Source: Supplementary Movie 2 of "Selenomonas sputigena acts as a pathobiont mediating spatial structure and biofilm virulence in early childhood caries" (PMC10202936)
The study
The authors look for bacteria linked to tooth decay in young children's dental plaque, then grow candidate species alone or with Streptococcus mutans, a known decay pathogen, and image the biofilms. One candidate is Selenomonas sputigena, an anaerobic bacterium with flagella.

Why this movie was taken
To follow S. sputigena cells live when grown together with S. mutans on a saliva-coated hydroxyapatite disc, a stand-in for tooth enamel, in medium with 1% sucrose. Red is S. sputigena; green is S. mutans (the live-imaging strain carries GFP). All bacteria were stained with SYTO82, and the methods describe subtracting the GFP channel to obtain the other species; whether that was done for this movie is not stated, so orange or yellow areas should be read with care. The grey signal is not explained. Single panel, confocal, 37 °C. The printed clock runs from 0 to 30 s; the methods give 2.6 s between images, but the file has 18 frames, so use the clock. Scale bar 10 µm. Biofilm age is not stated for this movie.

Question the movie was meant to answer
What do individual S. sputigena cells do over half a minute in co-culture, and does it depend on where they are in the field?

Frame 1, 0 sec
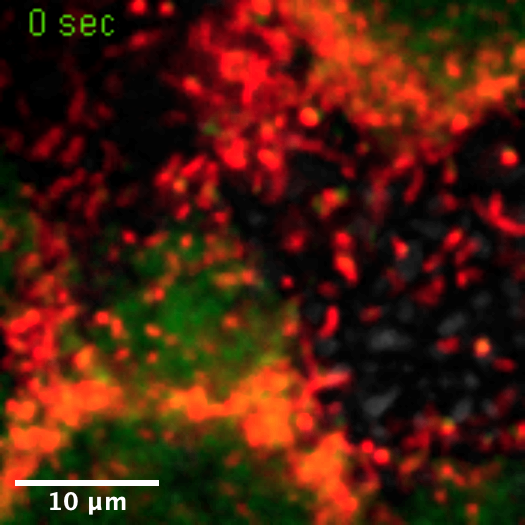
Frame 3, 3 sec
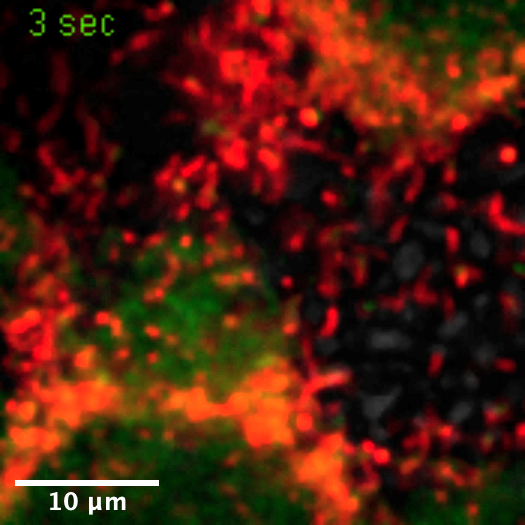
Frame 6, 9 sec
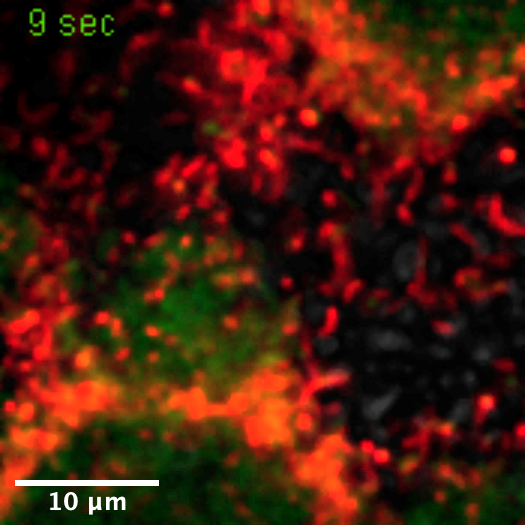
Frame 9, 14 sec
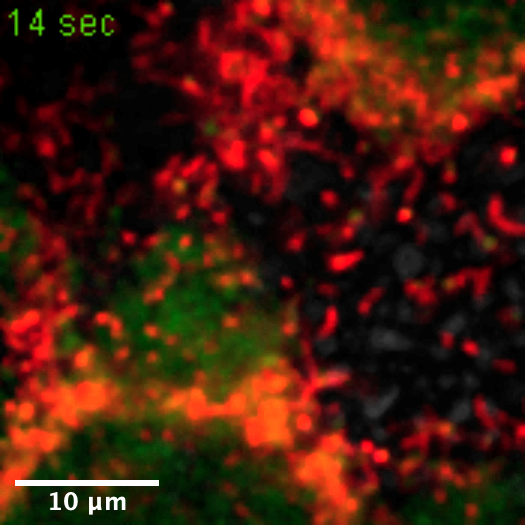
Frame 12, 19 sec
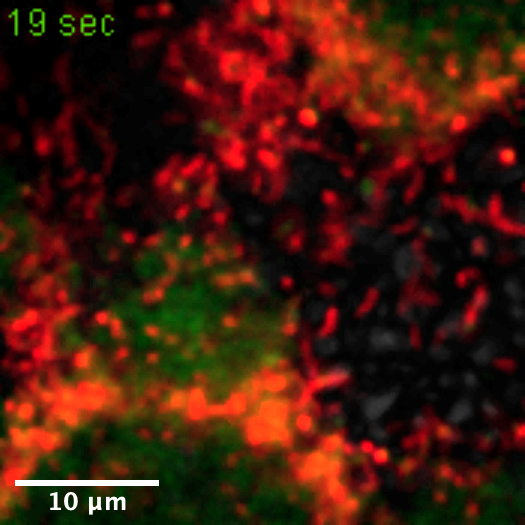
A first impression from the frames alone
One site in the open gap stays occupied by a smeared, fan- or triangle-shaped S. sputigena signal, as if a cell spins in place faster than an image is taken. Seen: a diffuse patch about 2 µm wide recurs at nearly the same place in most images from 0 to 30 s. It is fan-like or triangular at about 5, 16, 18 and 27 s, sharpens to a compact bright spot at 23 s, then broadens again. Fixed rods a few micrometres away stay sharp throughout, so the blur is local. Inference: one or two cells held at a point may sweep through many angles during a single scan. This could be the movie's best hint of powered rotation, since the larger tips between images could be thermal. Alternatives are a cluster slightly out of focus, or several cells trading places. The notes describe only the 19-25 s part, not the persistence.

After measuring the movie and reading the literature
A blurry moving spot, cause not settled
In a gap beside decay-causing bacteria, one spot holds blurred, shape-changing Selenomonas signal for the whole half minute; it may be two or more attached cells rocking and overlapping, but the movie cannot count the cells or show that a motor spins them.

The deciding tests are missing. There is no fast imaging, no labelling of single cells and no killed or flagella-less control, and a brightness test I hoped would count the cells failed its own control. What follows concerns one site in one movie.

The spot is real. About 9 µm into the open gap, near a small fixed hooked cell, red signal is present in 18 of 18 images. Random shifts of the images never gave more than 13 of 18, so signal is held there rather than recurring by chance. It looks like a fan or triangle at 5, 16, 18 and 27 s and a compact spot at 23 s, as the first reader wrote. A fixed rod nearby keeps its shape, angle and brightness, which excludes stage drift and general focus loss. Of 29 broad, dim patches in the gap, 14 are at this site and 15 elsewhere, so such shapes are concentrated here but not unique.

How many cells make it is less clear. Two maxima can be separated in 8 of 18 images, or 5-9 depending on settings. A visibly multi-cell tangle in Movie 1 gives 4-7 and a fixed rod gives none. But one cell that looks single gives 4-5, and a simulated rod caught in two averaged passes gives two maxima in 40% of images. The total brightness at the site varies fourfold, yet so it does for some apparently single cells, so that settles nothing. The authors' tracking figure draws two differently coloured tracks on this spot, one arriving from above; a broken track could look the same. I favour two or more rocking, overlapping cells, at about 55%.

What drives the motion is untested. Heat alone could turn a tethered 2 µm rod by roughly 40-80 degrees between images in water, less near a wall. The strain used was later described as predominantly non-motile in broth, and these anaerobes were exposed to air before imaging. None of this disproves powered motion, but blur is not evidence for it.

The paper already describes attached S. sputigena as tumbling in many directions, and Fig. 6C plots this very blob. In the passages read it does not mention a fan or spinning. Flagellum-tethered spinning is known in Pseudomonas aeruginosa. What remains new is a small description of one site. Imaging at 100 frames per second with de-energised cells would settle the cause.

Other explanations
A. One tethered cell in powered fast rotation: about 15%. For: held position, fans, local blur, flagellated species; a rod tipping upright would give the round spot at 23 s. Against: a continuous sweep never gave two maxima in simulation, yet they occur in 5-9 of 18 frames; no rotation sequence can be followed at about 1.8 s spacing.
B. One tethered cell rocking thermally: about 20%. My water estimate for a 2 by 0.6 µm rod is 7-14 degrees in 0.05 s and 41-83 degrees in 1.76 s, depending on pivot; wall drag would lower it. Angle changes between images therefore need no motor. The same question applies to the preferred multi-cell reading.
C. Stationary out-of-focus cells only: about 9%. Against: strong changes of shape and brightness; adjacent-frame correlation 0.57 versus 0.99 for the fixed rod. Passing neighbours account for some of that change.
D. Drift, repeated frames or compression: about 1%. Fixed neighbours stay still and every frame differs.

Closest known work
PMC10202936 (source, opened at passages): nearest. Same field, same blob plotted, same general behaviour (attached tumbling). Left over: the description of 30 s persistence and the fan shape at this one site.
PMC6855561 (opened at passages): P. aeruginosa tethered by its flagellum spins, and most wild-type cells stop within minutes; same proposed motion, but measured in an assay built for it, in another species.
PMC13339959 (opened at passages): strain ATCC 35185, used in the source paper, seldom showed translational movement in broth and was called predominantly non-motile. It weakens an assumption of powered motion, but conditions differ and turning in place was not reported in the passages read.

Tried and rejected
Total-signal conservation as a test for one cell: failed its control, because apparently single cells in Movie 1 also vary widely as they tilt, move or leave focus. My first comparison used two of them and was too favourable. Two-maxima count: kept only as weak evidence after the control and simulation. Vertical/horizontal roughness for scan combing: 1.12 at the site, 0.49 for the rod, dominated by rod angle and upsampling, so not diagnostic. Red-green offset: viewed, not measured; green flecks may be loose S. mutans or channel-processing residue. The brighter tangle at x 336-340, y 241-260 was inspected first and is another site.

